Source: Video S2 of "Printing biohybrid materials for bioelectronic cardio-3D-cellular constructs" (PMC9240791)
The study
The authors 3D bioprint hydrogels made from decellularized bovine bone extracellular matrix (bECM), with or without multiwalled carbon nanotubes (MWCNTs, an electrically conductive filler), containing human pluripotent stem cell-derived cardiomyocytes (REBL-PAT line). They test how the material and external electrical stimulation (2 h per day for 5 days; square wave, 2 V to −2 V, 1 Hz) affect the cells.

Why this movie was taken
It is one of four comparing bECM and bECM + MWCNTs, each with and without stimulation. This one should be bECM + MWCNTs 1 mg/mL without stimulation. It is a single greyscale panel that looks like transmitted light, with no fluorescent marker described. Such videos were analysed with MYOCYTER, which turns pixel-intensity changes between frames into a contraction trace. About 1 million cells per mL were printed. Frame interval, duration and scale are not given.

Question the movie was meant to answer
Do the cells in this hydrogel contract spontaneously, and if so, how often and how regularly?

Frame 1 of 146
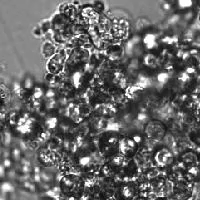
Human stem cell-derived cardiomyocytes sit here as a dense, multilayered aggregate, probably held together by cell contacts and the bone-matrix hydrogel. Rounded cells bulge from its free edge and others lie in and out of focus beneath them, so the cluster is several cells thick. In cardiomyocytes generally, a spontaneous depolarisation opens L-type calcium channels, the calcium that enters releases more from the sarcoplasmic reticulum, and myosin pulls on actin until pumps and exchangers clear the calcium. Gap junctions carry the depolarisation from cell to cell, so a well-coupled cluster shortens as one. Carbon nanotubes are added in the hope of improving electrical conduction through an otherwise insulating gel; this sample presumably had no external pacing, so any rhythm should come from the cells themselves.

Many cells are round and granular rather than elongated, with no visible striations, which suggests limited spreading and immature or poorly aligned myofibrils, though this resolution could not resolve sarcomeres anyway. Some granular, blebbed-looking bodies at the margin may be stressed or dying cells. Dark areas could be nanotube clumps or simply thick, light-scattering tissue. One frame cannot reveal beating: the test is whether neighbouring cells move inward together, recoil and repeat, unlike drift of the whole aggregate.

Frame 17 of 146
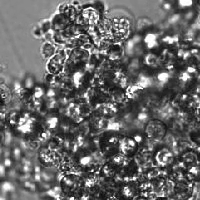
Cardiomyocytes in the protruding lobe begin a spontaneous beat as this interval ends. From frame 16 the granular cell near the tip is pushed toward the lobe's free end, by about 3 percent of a cell diameter within two frames, while cells on the lobe's opposite flank shift the other way. The sudden start, the opposed movements and the changing texture of the granular cell and its neighbour fit myocytes shortening between them and bulging or shoving neighbours aside. In single stem cell-derived cardiomyocytes, contraction likewise pushes some areas away from the focus of the beat (PMC3984432). Which lobe cell generates the force cannot be told.

A small group on the mass's far flank, at the edge of view, starts the movie slightly displaced and slips back around frames 13 to 16, possibly the end of a contraction already under way. Most of the deep mass shows no local shortening. The whole aggregate also trembles back and forth by up to about 3 percent of a cell diameter; because cells keep their spacing and the direction reverses every few frames, this is vibration of the sample or stage rather than beating.

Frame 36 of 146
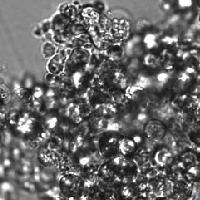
The lobe's cardiomyocytes complete their beat, and a separate group deep in the mass then starts one of its own. The granular cell reaches its greatest displacement, about 5 percent of a cell diameter, at frames 18 to 21, swings sideways and is close to its resting place by about frame 31. Fast onset and slower return are what calcium release followed by calcium removal should produce.

From frame 33, cells on one flank of a large dark round body deep in the cluster draw toward it by a few percent of a cell diameter, and a pale patch at its rim darkens by about a quarter within four frames. Unlike the tremor, this changes the spacing between neighbours, so myocytes there are probably shortening, although those supplying the force could lie out of focus. The lobe is tugged slightly the other way without starting a beat of its own, so force seems to travel through cell contacts or gel while excitation does not; the lobe may also still be refractory. The group on the far flank jumps at frames 31 to 34 as well, shortly before the deep one. The lobe's beat recruited neither group at once, which suggests weak electrical coupling.

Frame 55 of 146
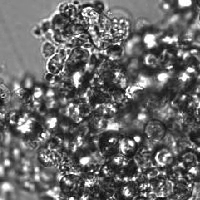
The deep cardiomyocytes finish their contraction and relax. Cells around the large dark body hold their shifted positions until about frame 40, then return, and the pale patch at its rim recovers by frame 43. The whole cycle takes about ten frames, or 0.3 to 0.4 seconds if the movie plays at ordinary video rates. The blurring of granules in one rounded cell and the loss of the dark body's crisp rim belong to this relaxation.

The lobe, which the deep contraction had tugged by about 2 percent of a cell diameter, returns with it, as a passive passenger should. The group on the far flank stays displaced longer, about 15 frames from its start, and slips back around frames 46 to 49. Different durations and an earlier start suggest that these two groups are not driven together beat for beat, though one may have triggered the other.

From about frame 49 every part of the aggregate rests, apart from the shared tremor. This looks like diastole between spontaneous beats, with no trigger reaching any group.

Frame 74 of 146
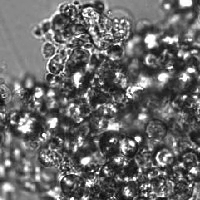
The lobe's cardiomyocytes beat a second time, following nearly the same path as before. From frame 57 the granular cell is pushed toward the free end, reaching about 5 percent of a cell diameter near frame 62; it then swings outward along the flank by a similar amount near frame 68 and is almost back at rest by frame 74. The lobe's opposite flank shifts the other way by less. A repeat of the same two-part movement, about 41 frames after the first onset, is strong evidence for spontaneous contraction and relaxation. The sideways phase could come from a second set of myocytes firing slightly later or from the way the lobe is anchored.

The group on the far flank fires again at frame 63, six frames after the lobe and about 32 frames after its own last start, and is still contracted at the end. Cells around the deep dark body do not join either group. Patches of one aggregate therefore keep different times, as expected if each has its own pacemaker cells and few working gap junctions connect them.

The small shared shift of the whole aggregate at the end of the interval is the continuing tremor.

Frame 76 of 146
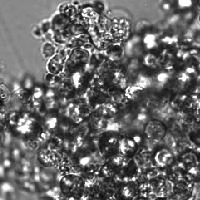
No new contraction begins in these two frames. Cells throughout the aggregate shift the same way by about 3 percent of a cell diameter, with the lobe following about 60 percent as far, but they keep their spacing and outlines. Jolts of this size have recurred throughout the movie and reverse direction, so this one is the shared tremor rather than the pull of a beat. The lobe's smaller share probably reflects firmer attachment or a different depth in soft gel.

Within this movement the lobe's myocytes are close to their resting shape after the second beat, while the group on the far flank is still held in its contracted position. The two groups are thus out of phase: one has relaxed before the other lets go.

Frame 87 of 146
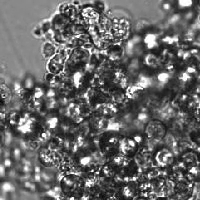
The group of myocytes on the far flank relaxes here, slipping back around frames 79 to 82 after roughly 16 frames in its contracted position. Its release comes several frames after the lobe's, as its start did, so the two groups are separate contractors rather than one sheet moving together.

The lobe and the cells around the deep dark body stay in their resting shape. The granular cell near the tip holds its place relative to its neighbours, which suggests the lobe is in diastole, waiting for its pacemaker cells to depolarise again.

The deeper mass ends the interval a few percent of a cell diameter from where it began, but it has wavered both ways in between and its cells have kept their spacing. The lobe's smaller share of this motion matches its behaviour during earlier jolts, so vibration of a soft, unevenly anchored sample explains it better than stretch or creep.

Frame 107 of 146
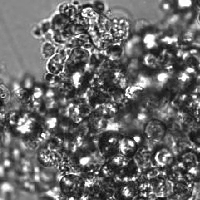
The lobe's cardiomyocytes beat a third time, following the same path as their first two beats. Near frame 89 the granular cell is pushed toward the free end, reaches about 5 percent of a cell diameter at frames 91 to 93, swings sideways and is back at rest by about frame 102. The lobe's opposite flank again moves the other way. The cycle of about 13 frames would last roughly half a second at ordinary video rates, within the sub-second contraction and relaxation times measured in single stem cell-derived cardiomyocytes (PMC3984432).

This beat starts about 32 frames after the second, whereas the second followed the first by about 41, so the lobe beats repeatedly but unevenly. Variable pacemaker depolarisation in immature myocytes or intermittent conduction within the lobe could cause this.

Cells around the deep dark body do not contract with it. The group on the far flank starts to move only at frames 105 to 107, after the lobe has relaxed, so the groups are still not firing together. Whole-field tremor continues and adds no lasting displacement.

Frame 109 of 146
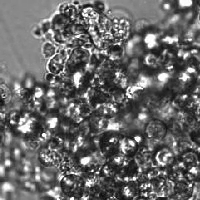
The myocytes on the far flank continue a contraction that began about frame 105, and their neighbours near the edge of view are drawn further from rest over these two frames. This is their third visible start, about 42 frames after the previous one compared with about 32 before that, so their timing is uneven too. The lobe has only just relaxed and keeps its resting shape, and the cells around the deep dark body are still.

The larger movement, a jolt of the whole aggregate by about 3 percent of a cell diameter with the lobe following less far, preserves spacing between cells. It reverses the direction of the jolt near frame 76 and matches many others in size, so it belongs to the sample's tremor and says nothing about beat timing.

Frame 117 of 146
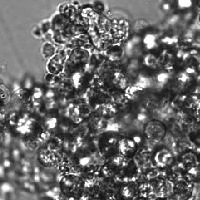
The myocytes on the far flank stay in their contracted position through this interval, while the lobe and the cells around the deep dark body remain in their resting shapes. A hold of this length resembles that group's earlier contractions, which also lasted about 15 frames. It may mean slow calcium removal or several myocytes firing in quick succession; motion alone cannot separate these.

The aggregate as a whole shifts by about 4 percent of a cell diameter between the first and last frames, with the lobe following by less, but the path goes back and forth and cells keep their spacing. This is the shared tremor, with no sign of progressive creep. The lobe's granular cell keeps its cluster of rounded bodies and its place beside its neighbours, as expected in diastole.

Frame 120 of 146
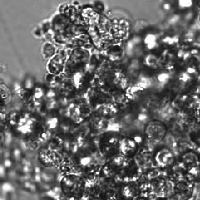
The myocytes on the far flank begin to relax at the end of this interval, starting to slip back around frame 119 after about 15 frames in their contracted position. Nothing else in the aggregate contracts: the lobe has been at rest since about frame 102, and the cells around the deep dark body keep their spacing.

The whole field jolts by about 3 percent of a cell diameter by frame 120, the lobe about half as far. The deeper mass moves opposite to its net shift over the previous interval, so this is the back-and-forth tremor rather than another step of one-way slip. Beats have to be read from cells moving relative to their neighbours, and by that measure only the far-flank group changes state here.

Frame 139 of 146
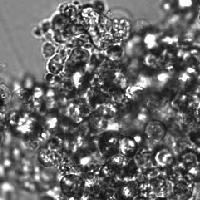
The lobe's cardiomyocytes beat a fourth time. At frame 126 the granular cell jumps toward the free end, reaching about 5 percent of a cell diameter by frames 127 to 128; it then swings outward along the flank and is close to rest again by about frame 138. The elongated bright cell beside it moves the opposite way by nearly as much, so neighbours separate and come back together. Drift or vibration, which carries all the cells together, cannot do that.

This start comes about 37 frames after the third, giving intervals of roughly 41, 32 and 37 frames. The lobe is therefore beating spontaneously but irregularly. The first outward movement is faster and briefer than before, so the pull also varies from beat to beat.

The group on the far flank finished relaxing around frame 121 and does not fire with the lobe. Cells around the deep dark body, which contracted once near frames 33 to 43, stay still. The granular cell's fewer, clearer rounded bodies accompany its movement and small focus changes, so they do not show vacuoles merging.

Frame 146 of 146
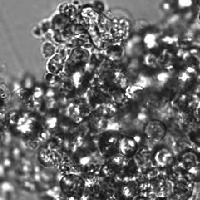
The cardiomyocytes end the recording at rest. The lobe has relaxed after its fourth beat, its granular cell stays near its resting place, and neither the far-flank group nor the cells around the deep dark body contract. Only the shared tremor continues, carrying all cells by up to about 2 percent of a cell diameter. The rounded bodies in the granular cell lose some sharpness again, which argues against lasting vacuole merging.

This field therefore does show spontaneous contraction. The lobe beats four times at intervals of about 41, 32 and 37 frames, the far-flank group starts three times at intervals of about 32 and 42, and the deep group contracts once. At ordinary video rates, 146 frames last five to six seconds and the lobe averages roughly 40 to 50 beats per minute, but the true frame interval is unknown. Separate timing points to several local pacemakers with poor conduction between them. Other regions stay still, perhaps because their cells are immature, poorly spread, stressed or not firing. A calcium or voltage reporter would separate silent cells from cells that fire without moving.

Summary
Stem cell-derived cardiomyocytes form a dense aggregate, presumably in bone-matrix hydrogel. When such cells beat, calcium entry triggers further release from internal stores, myosin shortens the cell, and calcium removal lets it relax; gap junctions can synchronise neighbours.

Here small groups of cells contract spontaneously and separately. In the protruding lobe, a granular cell is pushed toward the free end by about 5 percent of its diameter while cells on the opposite side move the other way; all return within about 12 to 16 frames. This happens four times, starting near frames 16, 57, 89 and 126. Deep in the mass, cells around a large dark body draw together and relax once, at frames 33 to 43. A third group on the far flank jumps near frames 31, 63 and 105 and relaxes about 15 frames later; it may already be contracted when the movie opens. Much of the aggregate shows no local movement.

The whole sample also trembles back and forth by a few percent of a cell diameter. This motion preserves spacing between cells and is probably vibration of the stage or gel.

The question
Yes: some cells contract spontaneously, but weakly, locally and irregularly. The lobe's intervals are about 41, 32 and 37 frames, and the far-flank group's about 32 and 42. At ordinary video rates the lobe would average roughly 40 to 50 beats per minute, but the frame interval is not given, so the rate is provisional. Four beats are also too few to characterise rhythm well. The groups do not fire together, so the aggregate has no single rhythm. A contraction trace from the whole field would mix three clocks with the tremor; MYOCYTER can restrict analysis to moving structures (PMC6805901), which would help here if each group were measured separately after removing the shared motion. I cannot confirm the material or stimulation condition, and one movie cannot show an effect of nanotubes.

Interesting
1. Force crosses between groups more readily than excitation. The deep contraction tugs the lobe by about 2 percent of a cell diameter without making it beat, although the lobe, just relaxed, may have been refractory. Weak gap-junction coupling with several local pacemakers would explain this; confidence is moderate. Image calcium in all three groups, stain for connexin 43 at their borders, and pace one group to see whether the others follow.

2. The granular lobe cell moves in every lobe beat, yet its rounded bodies suggest vacuolation or injury. It may be a passenger pushed by healthy neighbours rather than the motor. Its motion is clear but its role is a guess. Test with calcium imaging, live/dead dyes and staining for α-actinin and troponin T; blebbistatin, which blocks myosin, should stop the beats but leave the tremor.

3. The cells are crowded beside a nearly cell-free region, although about one million per mL evenly spread would lie roughly 100 µm apart. Clumping before printing or later compaction could create electrically isolated islands, which fits the separate rhythms. The crowding is clear; how it arose is unknown. Image from printing onward, then map voltage across gaps, with and without nanotubes.

